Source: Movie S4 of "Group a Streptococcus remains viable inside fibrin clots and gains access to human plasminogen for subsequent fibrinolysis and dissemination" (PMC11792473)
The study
The authors trap GAS, a human bacterial pathogen, inside fibrin clots made in a dish and film the clots and bacteria over hours. Streptokinase (SK) is a secreted GAS protein that activates human plasminogen (hPg) to plasmin, an enzyme that can digest fibrin.

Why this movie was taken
It tests the role of SK. The bacteria are the skin-tropic isolate AP53 with SK inactivated (ΔSK). Clots were formed from human fibrinogen and thrombin with the bacteria mixed in, labelled with DyLight 488 NHS-Ester, washed, and imaged in Todd-Hewitt broth with hPg (7 µg/mL) at 37°C, 5% CO2. Single panel, green fluorescence: labelled fibrin. There is no separate bacterial colour; a companion movie (Movie S3) shows DIC. Imaging was every 10 min for 10 h; the printed clock in this file runs from 420 to 600 min (19 frames). Scale bar 50 µm. It is not fully clear whether hPg was added before or after clot formation.

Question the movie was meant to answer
What happens to the fibrin structure over time when the trapped bacteria lack SK and hPg is present?

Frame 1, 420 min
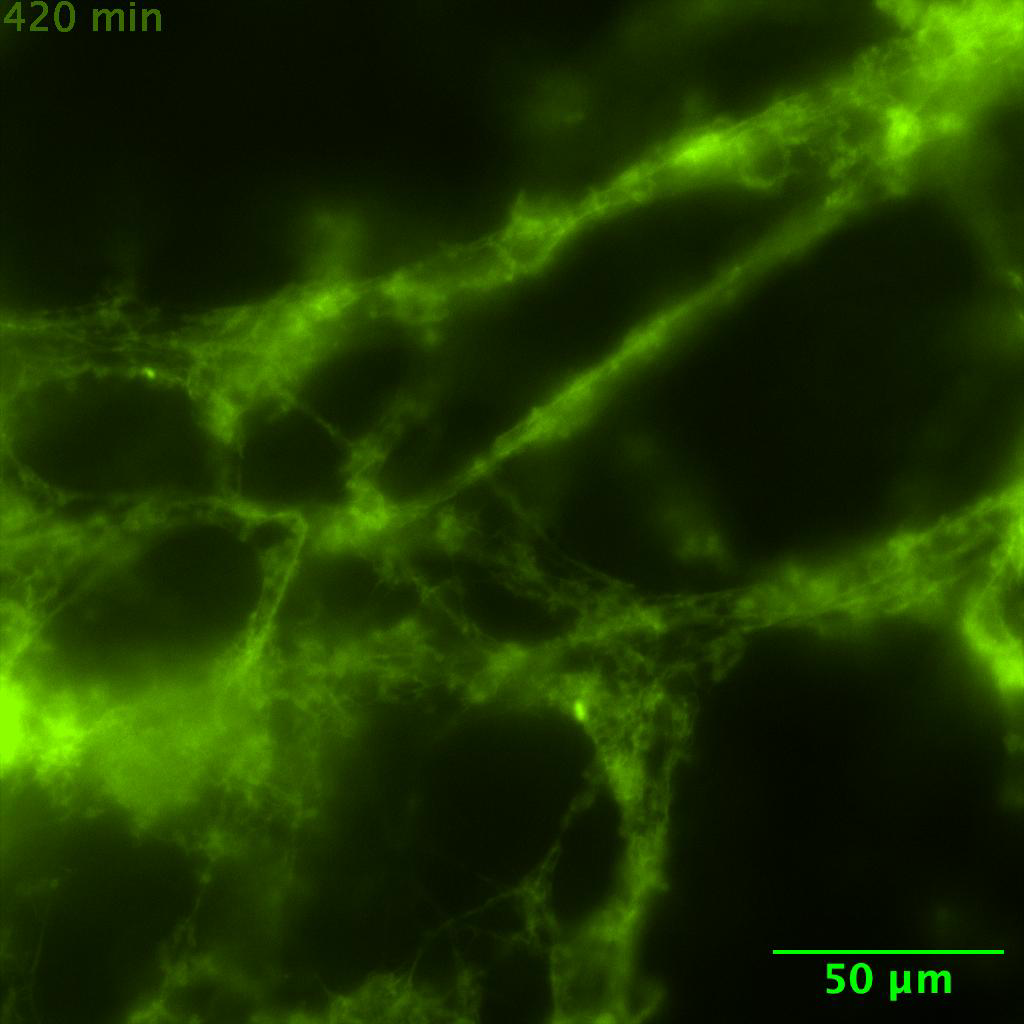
Fibrin here is a scaffold with GAS trapped inside it. Thrombin cleaves fibrinogen into monomers that assemble into fibres and branch into a gel. Plasminogen from the broth can bind lysines on that fibrin, but it stays an inactive zymogen until an activator converts it to plasmin. Wild-type GAS supplies streptokinase, which complexes with human plasminogen, opens its active site and turns further plasminogen into plasmin. The ΔSK bacteria lack this step, so the movie asks whether fibrin survives around them, or whether something else, such as mechanical pushing, other proteases or trace plasmin, still alters it.

Seven hours in, the fibrin is still abundant but far from uniform. It is gathered into thick cables and dense masses around rounded, fibrin-poor spaces tens of micrometres wide, much larger than the pores usual in a plain fibrin gel. Fine fibrils still fray from the cables and bridge neighbouring spaces, so digestion is not complete. The long, straight strand between two junctions looks taut, suggesting the network carries tension. The bacteria are not visible in this channel, but the companion DIC movie (S3) shows the same field, and there they crowd along the fibrin cables and inside the dense masses, while the spaces hold only scattered chains. The spaces are therefore unlikely to be room made by colonies swelling inside them. Uneven clotting, fibrin drawing together with its bacteria, or earlier local lysis are better candidates.

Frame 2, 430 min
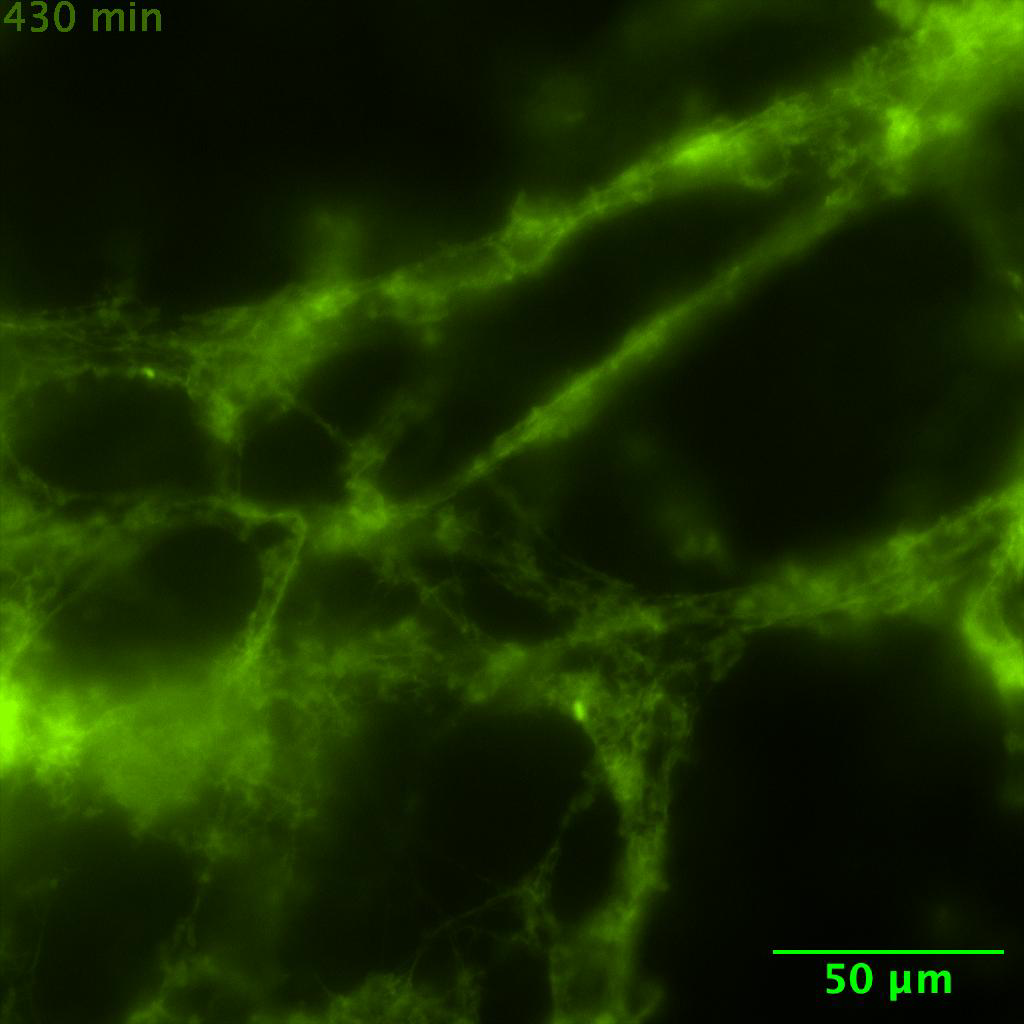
The fibrin network holds essentially unchanged over these ten minutes, so neither plasmin nor bacterial pushing is remodelling it visibly at this pace. The finest fibrils are the telling part: a few plasmin cuts across a thin fibre can sever it, yet the delicate bridges between neighbouring spaces are still attached at both ends. The long straight strand also keeps its line and its anchorage; if it is under tension, as it appears, a break should have made it recoil.

The spaces keep their widths too, to within about half a micrometre, so the bacteria packed along the cables are not pushing the fibrin outward measurably. The companion DIC movie of this field shows those chains and clumps holding their places as well. They may have slowed their growth after seven hours in broth, or be expanding too slowly to show in one interval. The fibrin signal falls by about an eighth in this single step, but almost evenly over thick and thin fibres, and the companion's transmitted light drops at the same moment. A change in imaging conditions explains that better than digestion. Slow proteolysis remains possible.

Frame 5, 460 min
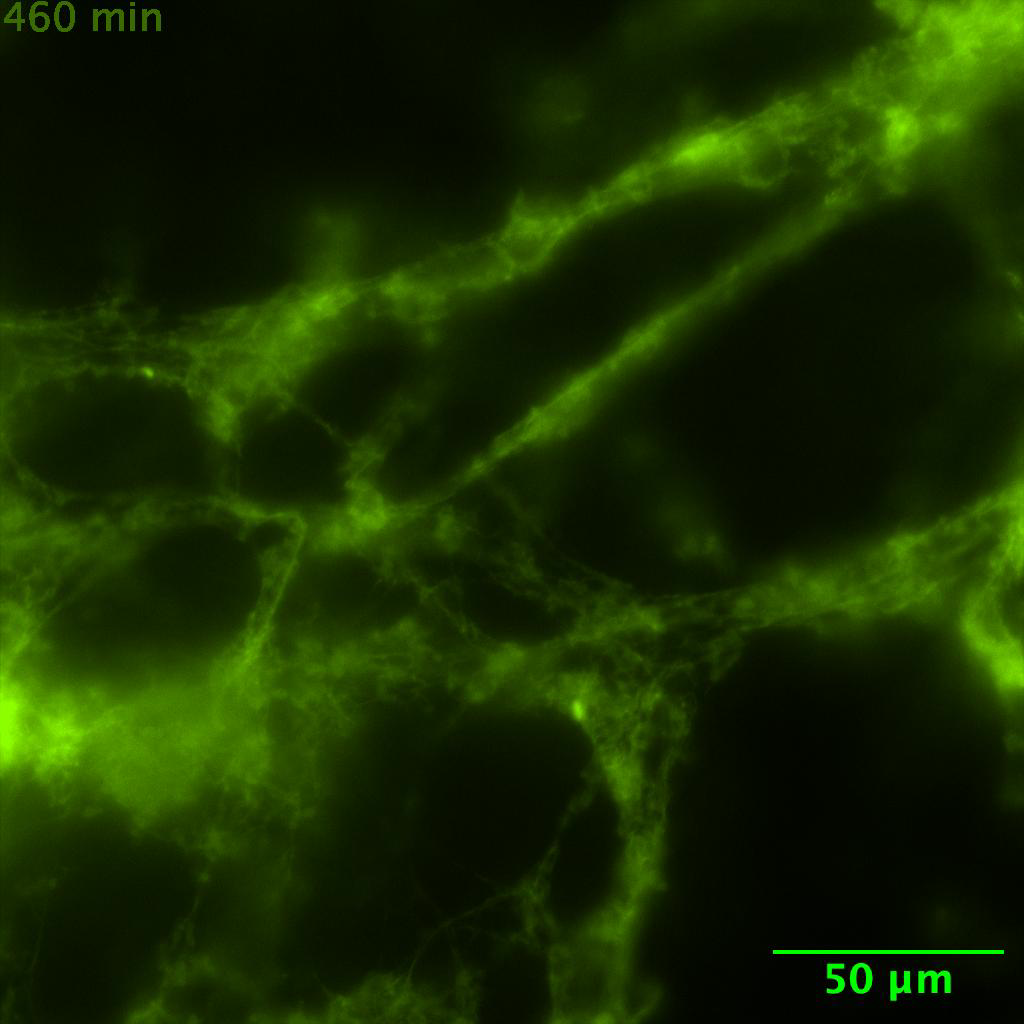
The fibrin scaffold stays intact for another half hour, so active lysis has not visibly taken hold over the 40 minutes followed so far. The thin bridges between spaces, the fraying fibrils along the cables and the long straight strand all keep their attachments, with no recoil or widening gap.

This matters because plasmin digestion is normally self-reinforcing: early cuts expose C-terminal lysines on fibrin, which recruit more plasminogen. Once an activator starts that loop, loss should speed up, and no such acceleration shows here. AP53 is known from other work to carry PAM, an M protein that binds human plasminogen tightly (PMC9173704), but binding alone does not make plasmin. Plasminogen is therefore probably sitting on fibrin and bacteria largely unactivated, though the movie does not show where it is.

The spaces keep their size and the cables do not visibly swell, so the bacteria that the companion DIC movie places along them are not visibly spreading the fibrin apart.

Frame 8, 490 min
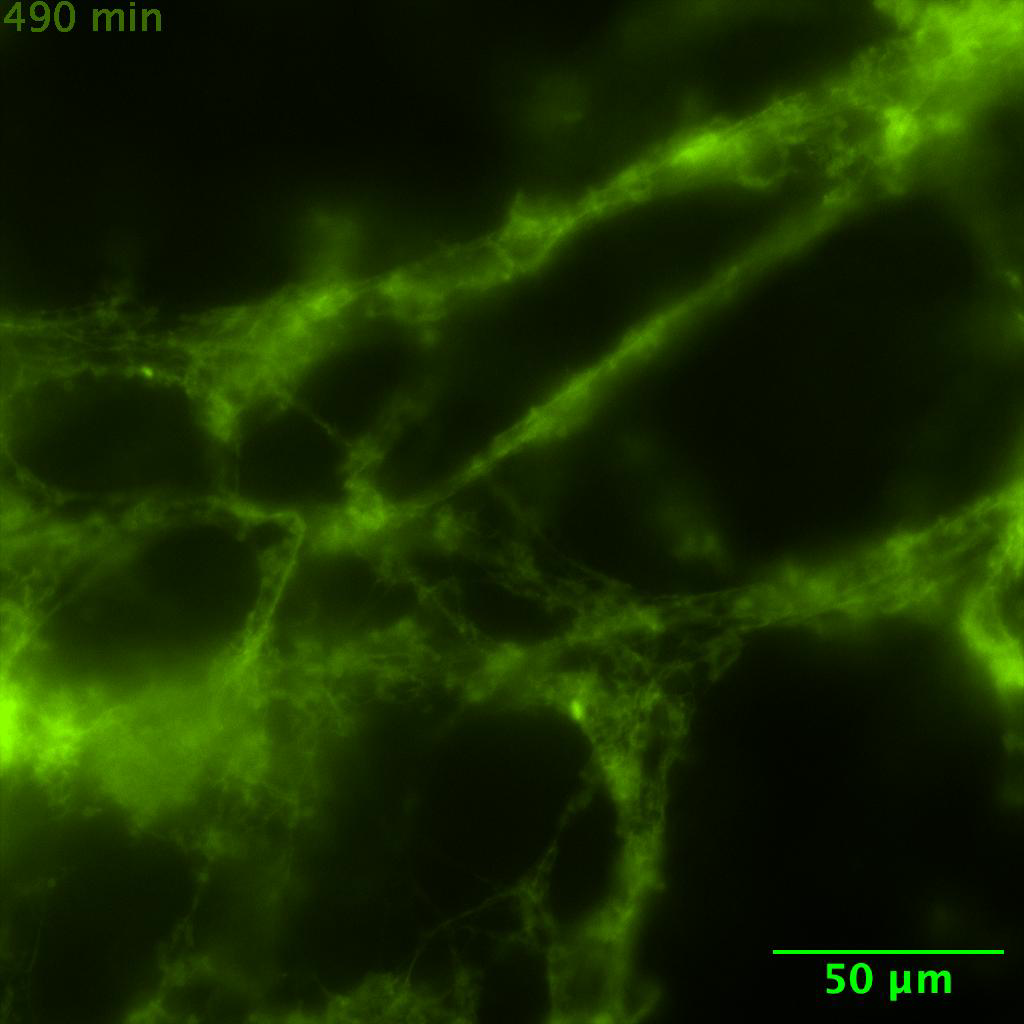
The fibrin scaffold comes through another half hour without visible loss. The fine bridges between spaces, the frayed fibrils and the long straight strand all keep their attachments, so 70 minutes of this window have passed with no sign of the self-reinforcing lysis that plasmin would drive.

The persistence also speaks to other enzymes. GAS can secrete SpeB, a cysteine protease that tends to rise as cultures leave exponential growth and degrades fibrinogen in other work (PMC8745752), so it could probably attack fibrin too. No such attack is visible here. AP53 as isolated carries an inactivating CovS mutation (PMC4072638), a defect that usually lowers SpeB and may contribute, but SpeB is not measured in this movie.

The spaces still do not widen, so whatever opened them acted mainly before this window. The companion DIC movie adds that the bacterial chains and clumps cover about the same area from 430 to 490 minutes, so little net growth accompanies the stable fibrin. That does not show whether the cells are alive, and this field alone cannot show that missing SK is the cause.

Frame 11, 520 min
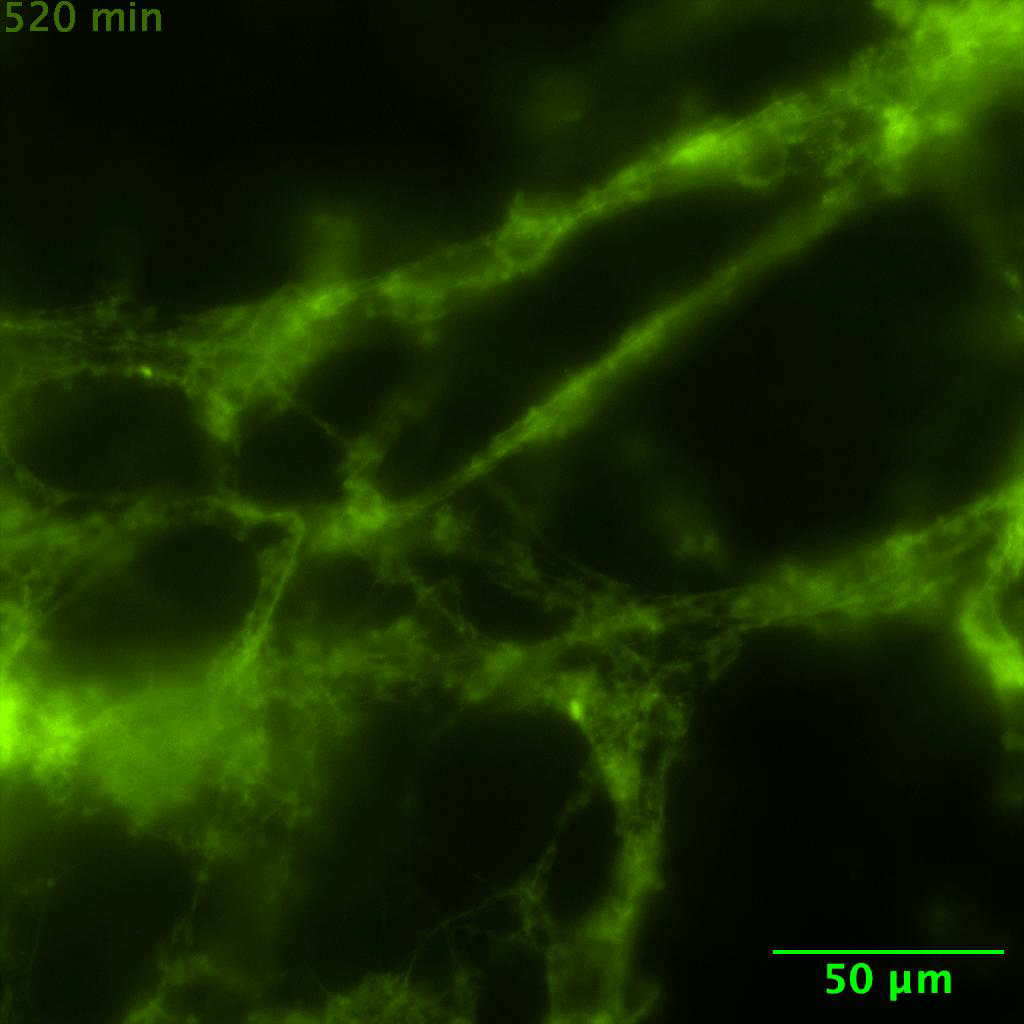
The fibrin scaffold again holds without visible remodelling, now through 100 minutes of this window. The thin bridge between neighbouring spaces and the sharply bent strand beside the dense fibrin mass keep their shape and attachments, and the spaces do not widen.

This stability suggests very little active plasmin. Plasma normally restrains plasmin with α2-antiplasmin, but a clot made from fibrinogen and thrombin in broth probably contains little of it, so even modest activation should go largely unchecked and cut the fine fibrils first.

One caution is that the NHS-ester dye attaches to lysines, the residues that help plasminogen dock and where plasmin often cuts. Labelling could therefore slow digestion somewhat, but it does not prevent it. In the companion movie of wild-type AP53 with plasminogen (S2), most of the fluorescent fibrin disappears between about 210 and 260 minutes, and in earlier work AP53 with plasminogen dissolved clots carrying this same dye within hours (PMC8230121). The dye alone is therefore unlikely to explain the persistence here.

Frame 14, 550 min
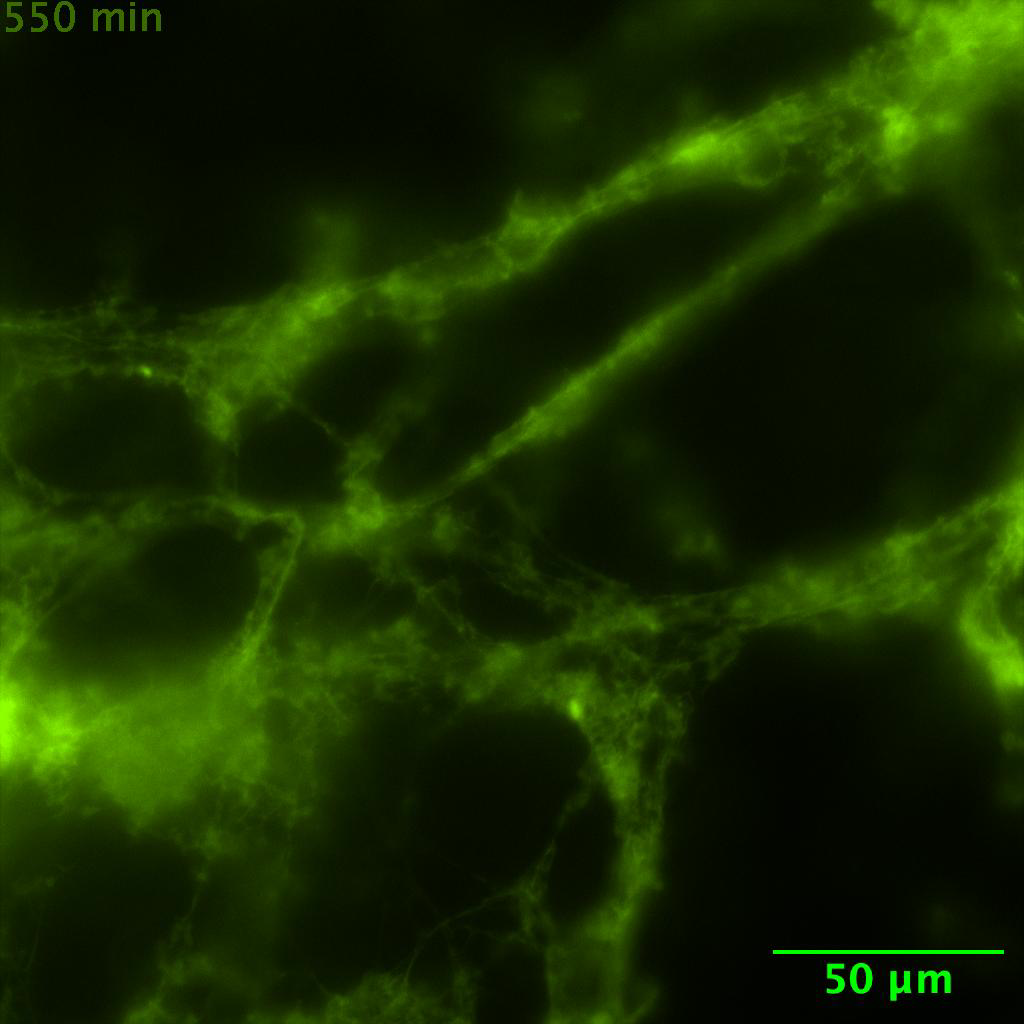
The fibrin scaffold again shows no visible loss or rearrangement over these 30 minutes, 130 minutes into this window. The dense fibrin mass and its frayed margin stay in place, and the fine bridges and the bent strand beside it remain attached. If plasmin were releasing soluble labelled fragments in quantity, they should diffuse away and leave the mass eroded at its edges, where enzyme from the broth has easiest access.

The lack of creep is also informative. Fibrin under load can slowly stretch as protofibrils slide past one another, and factor XIIIa crosslinks resist this in other work. The long straight strand neither sags nor lengthens visibly, so its load is probably steady and its fibres may be crosslinked, since fibrinogen preparations often carry some factor XIII. Neither was measured here, and scattered plasmin cuts inside thick cables could still escape detection.

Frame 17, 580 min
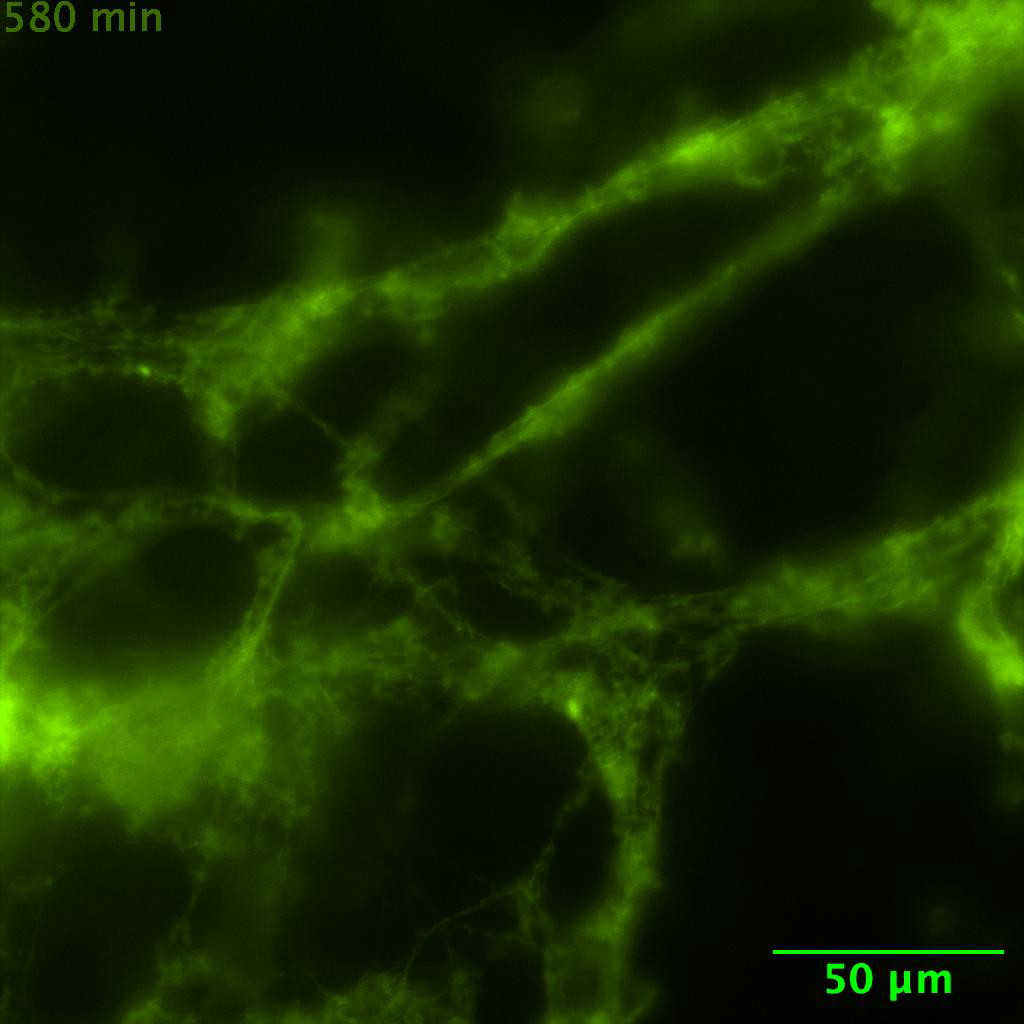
The fibrin scaffold still shows no visible digestion or rearrangement, now 160 minutes into this window. The straight strand remains anchored at both ends, and the fine bridges and the looped fibrils beside the upper cable persist through the interval.

This clot contains no host cells, so it has no obvious source of tissue-type or urokinase-type plasminogen activator, the enzymes that could replace streptokinase in tissue. In other work, AP53's streptokinase belongs to a subtype (SK2b) that activates plasminogen efficiently once PAM has bound it. The mutant therefore probably keeps the docking half of this system while lacking the activator, which fits the persistent fibrin. In an infected wound, host activators might still convert the bound plasminogen, so stability here need not mean stability there. The movie also cannot exclude fibrin loss before 420 minutes.

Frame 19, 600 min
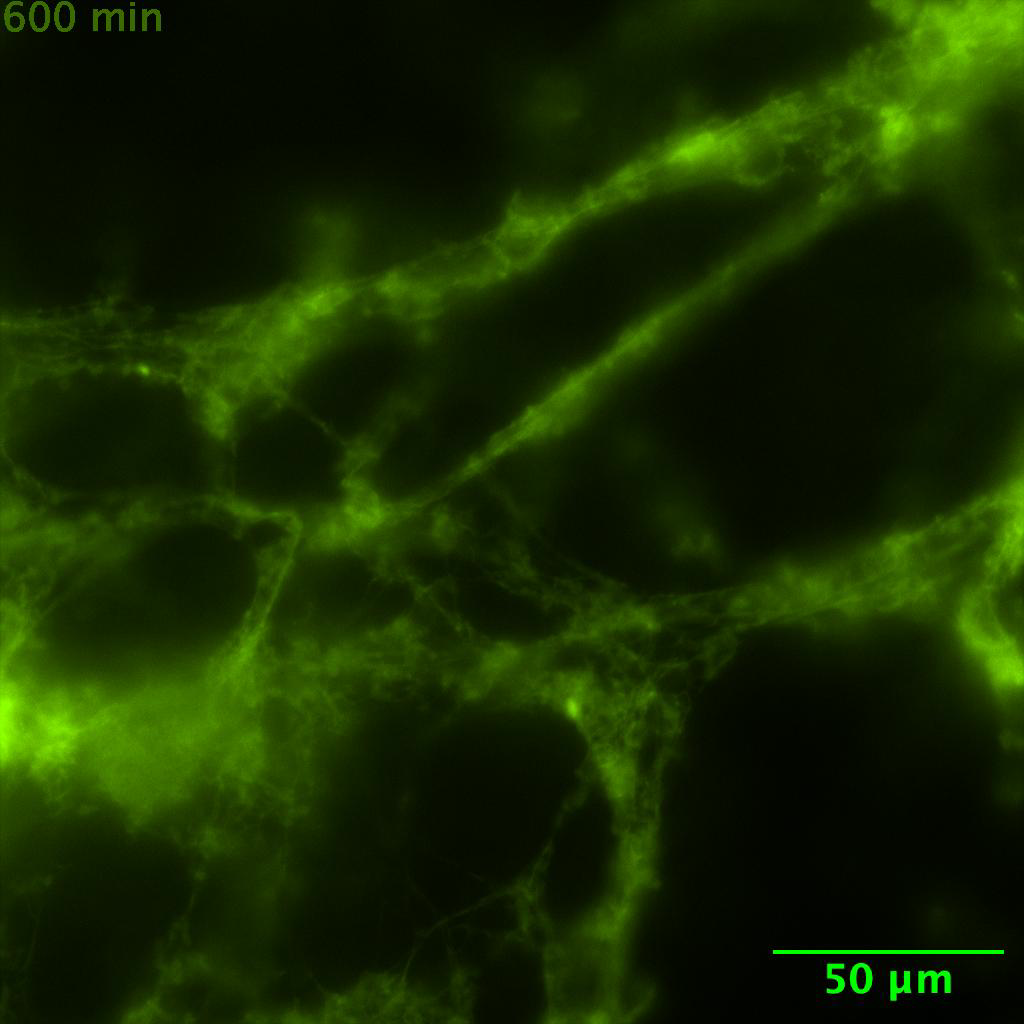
The fibrin scaffold reaches ten hours with no visible loss or rearrangement in these last 20 minutes: the straight strand, the thin bridge to its lower junction and the fraying fibrils all remain attached. Over the full 180 minutes shown, fibrin around the ΔSK bacteria therefore persists, even with plasminogen supplied.

Poor delivery of plasminogen is an unlikely reason. A protein of about 90 kDa should diffuse across 100 µm of open gel in minutes, and although binding to fibrin slows it, the wide spaces here give easy access from the broth. The missing step is more probably activation, which fits the loss of streptokinase: wild-type AP53 with plasminogen lost most of its labelled fibrin before 300 minutes in the companion movie S2.

For GAS, an intact scaffold probably means staying confined in the clot, whereas plasmin would open routes for spread. The companion DIC movie fits this, since the chains and clumps along the cables still hold their places at 600 minutes, although non-motile cocci that have stopped growing would also stay put. The spaces, already present at 420 minutes, still have no established origin.

